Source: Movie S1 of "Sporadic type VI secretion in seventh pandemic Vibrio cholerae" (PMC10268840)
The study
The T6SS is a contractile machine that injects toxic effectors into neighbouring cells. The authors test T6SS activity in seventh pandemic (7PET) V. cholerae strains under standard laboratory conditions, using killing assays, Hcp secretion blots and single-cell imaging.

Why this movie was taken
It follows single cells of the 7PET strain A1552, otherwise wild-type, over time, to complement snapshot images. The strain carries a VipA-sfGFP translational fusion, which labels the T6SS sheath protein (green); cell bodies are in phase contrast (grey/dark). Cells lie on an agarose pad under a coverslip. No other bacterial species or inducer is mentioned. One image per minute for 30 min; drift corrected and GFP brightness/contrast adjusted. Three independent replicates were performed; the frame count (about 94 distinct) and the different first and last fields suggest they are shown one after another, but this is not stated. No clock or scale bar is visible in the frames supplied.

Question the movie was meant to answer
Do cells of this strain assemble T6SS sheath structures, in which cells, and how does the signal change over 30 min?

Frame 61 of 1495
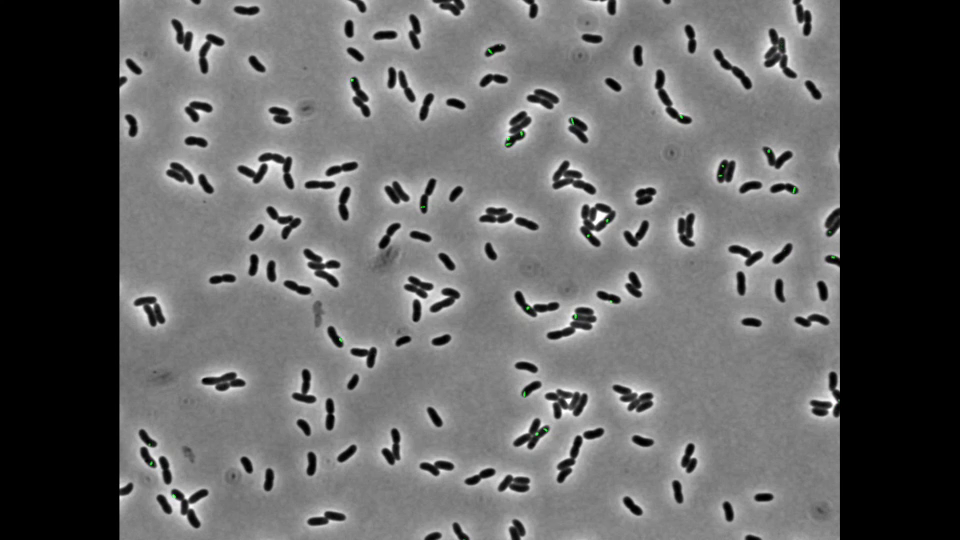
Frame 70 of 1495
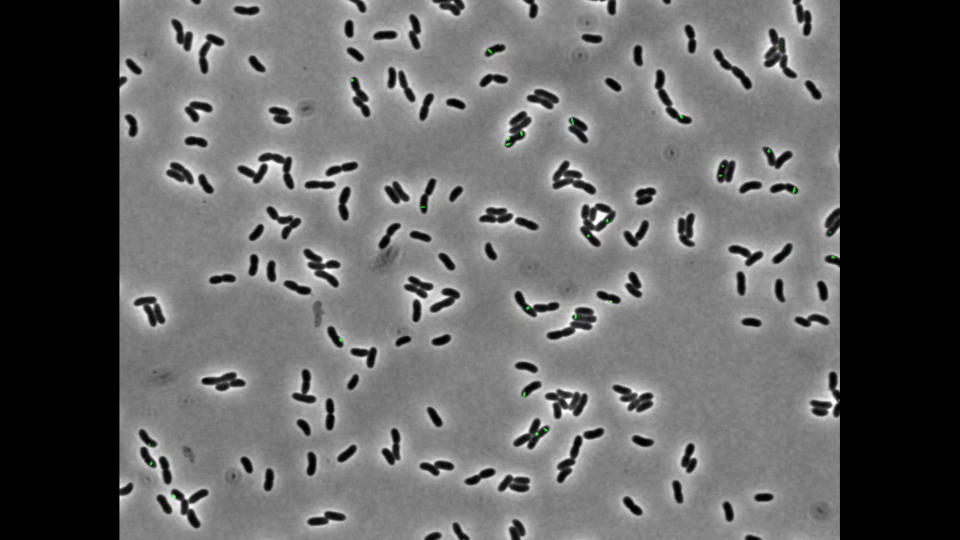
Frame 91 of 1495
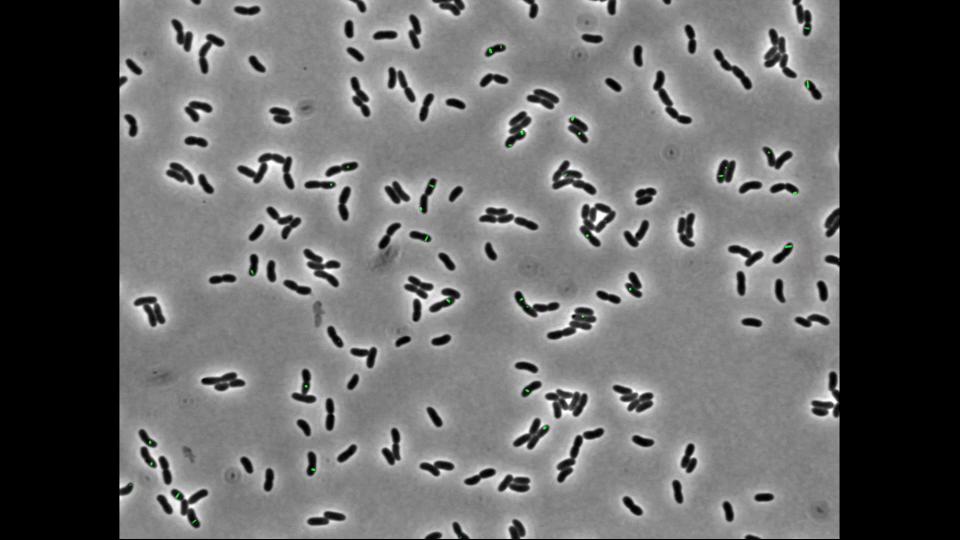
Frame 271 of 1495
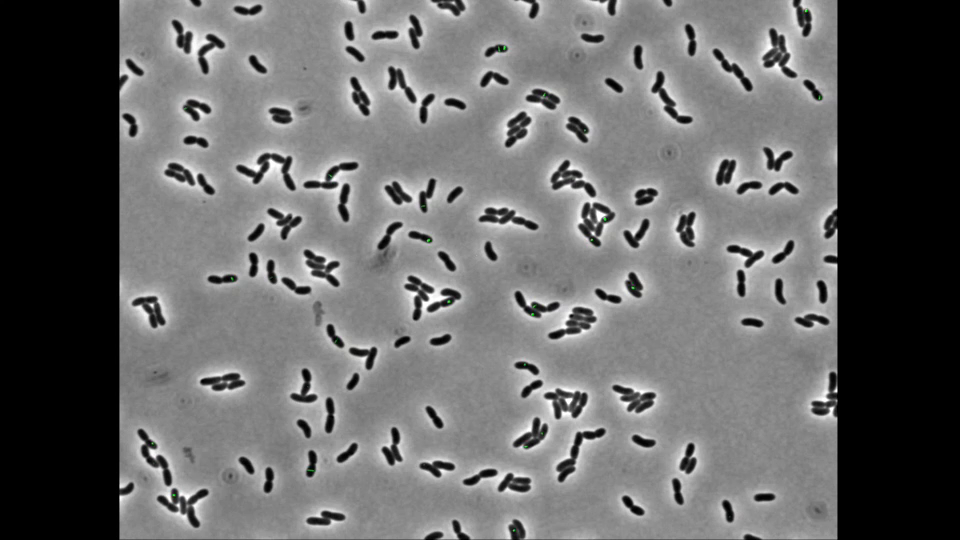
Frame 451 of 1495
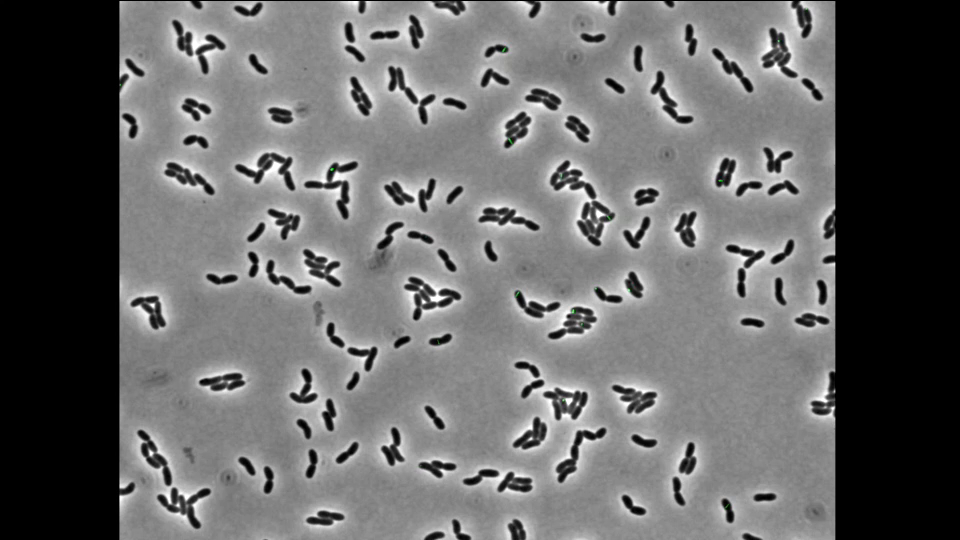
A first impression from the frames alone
A minority of A1552 cells assemble and recycle T6SS sheaths with no prey or added inducer. Seen: VipA bars and foci occur in about 5-15% of cells at any moment in three separate populations, and bars are replaced by foci, vanish and return. Established: pandemic strains are usually described as largely T6SS-silent in standard laboratory conditions, and VipA-sfGFP concentrates in assembled sheaths. Inference: 'silent' may be a bulk average that hides an active subpopulation whose total output is too low for killing assays or Hcp blots. Sheath turnover alone does not prove effector delivery.

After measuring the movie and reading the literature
A minority of cholera cells build secretion weapons
With no prey or added inducer, about 3 to 13 in 100 cells of one pandemic cholera strain show an assembled type VI secretion structure at any moment and about a third show one within half an hour, as the source paper itself reports.

What this movie cannot test comes first: it has one strain, one image per minute and no mutant, so contraction, delivery and cause are not shown by it. The observation itself holds, and it is the source paper's main message.

Three replicates, separated by title cards, each show a minority of A1552 cells with VipA bars or foci. In all, 340 of 1,059 cells were positive at least once in 30 min. Per image the share peaks at 9-13% and ends at 2.5-4%, so the first reader's 5-15% describes only the earlier part. The count is stable over a range of thresholds, and 2,107 of 2,195 spots lie in segmented cells. Of the positive cells, 139 of 340 went dark for two or more images and lit again, which is also visible by eye.

The paper reports 33 +/- 2.4% from this time-lapse (Fig. 2c) and 5-10% in snapshots, and offers the subpopulation as a reason for weak bulk readouts. It already ran most of the checks that the reader asked for: a vasK mutant with the fusion, concentrated Hcp blots and killing of a sensitive prey by the untagged strain. It also shows dependence on HapR and VxrB. Two facts limit this. Another paper says that loss of VasK in V52 blocks secretion but not assembly, so the vasK control is debatable in general. N16961 kills about as well as A1552 without visible structures.

One item is not in the passages I read. Structures recur in the same cells. I first compared with images drawn independently, which was too weak a test because structures last about three minutes. Re-dealing whole episodes to random cells predicts 37-45% ever-positive cells, against 30-34% seen. Merging short gaps lowers the prediction to 33-40%, and replicate 2 is then only about 2.4 SD away. After a dark gap of at least three images, re-use is 14-18% against a base of 5-6%. I infer unequal activity between cells. The cause is untested, unequal detectability or unsplit clusters could contribute, and ON/OFF T6SS subpopulations are already described in enteroaggregative E. coli and Yersinia.

Signal falls in all three replicates, but spot brightness falls too and the cells barely grow, so bleaching and real decline cannot be separated. Tests for shared activity between touching cells and for contact dependence were inconsistent.

The finding is real and correctly read, and it is already published with this movie. Interest is low.

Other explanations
(1) Non-working aggregates or a fusion artefact. For: most objects are foci, contraction is not resolved, and the V52 statement on vasK. Against: bars, minute-scale turnover, absence in three mutants, activity of the untagged strain. Probability 0.03. (2) Noise or compression. Against: 2,107 of 2,195 spots fall in cells; the result is stable across thresholds 25-60. Probability <0.01. (3) All cells equally likely to start a structure. Tested by re-dealing whole episodes to random cells, which keeps their lengths: expected ever-positive 44.5, 37.4, 43.7% against 31.9, 29.8, 34.1% seen. If gaps of up to two images are counted as one episode the expectation is 39.6, 32.6, 39.5% (SD 1.2-1.3), and replicate 2 is then only about 2.4 SD away. For: bleaching may hide late recruits. Unlikely but not excluded in replicate 2; probability 0.1. It would not remove the minority observation. (4) Fall in signal: bleaching (spot peaks fall) or real decline on a PBS pad (hardly any growth); not separable here.

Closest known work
PMC10268840 (source, opened): the same strain, movie, fraction and explanation; what it lacks is re-use by the same cells and the time course. PMC13262931 (opened, passages): enteroaggregative E. coli, reversible heritable ON/OFF T6SS subpopulations by time-lapse; same kind of state, other species, followed over generations. PMC12503267 (opened, passages): Yersinia T6SS4, about 10-15% ON; it says V. cholerae was reported as homogeneous. PMC9213491 (opened, passages): A1552 called mostly silent; a SNP switches it on. PMC9426512 (opened, passages): VipA-sfGFP in V52 biofilms, VxrB promotes assembly; it differs on vasK and assembly. PMC4441509 (search entry only, not opened): VxrB regulates T6SS. Left as new: only a modest measure of re-use by the same A1552 cells over 30 min.

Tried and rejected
My first null (85-89% ever-positive, checks stage) re-drew each image independently; it was unfair because structures last about 3 min, and is withdrawn for the episode null of a check. The 3-4-fold figure at lag 10 did not exclude long-lived structures; with a dark gap it is 2.4- to 3.4-fold. Cells positive in both halves, 43, 37, 50 against 16.3, 13.8, 19.1 expected, include structures spanning the midpoint. Neighbour sharing: touching pairs both positive 27, 28, 34 against 23.4, 18.7, 28.3 expected, p = 0.19, 0.006, 0.10; not claimed. Contact dependence: ever-positive alone vs touching 19.5 vs 33.7, 27.5 vs 30.2, 33.8 vs 34.1%; inconsistent. Regulated shut-down: inseparable from bleaching.

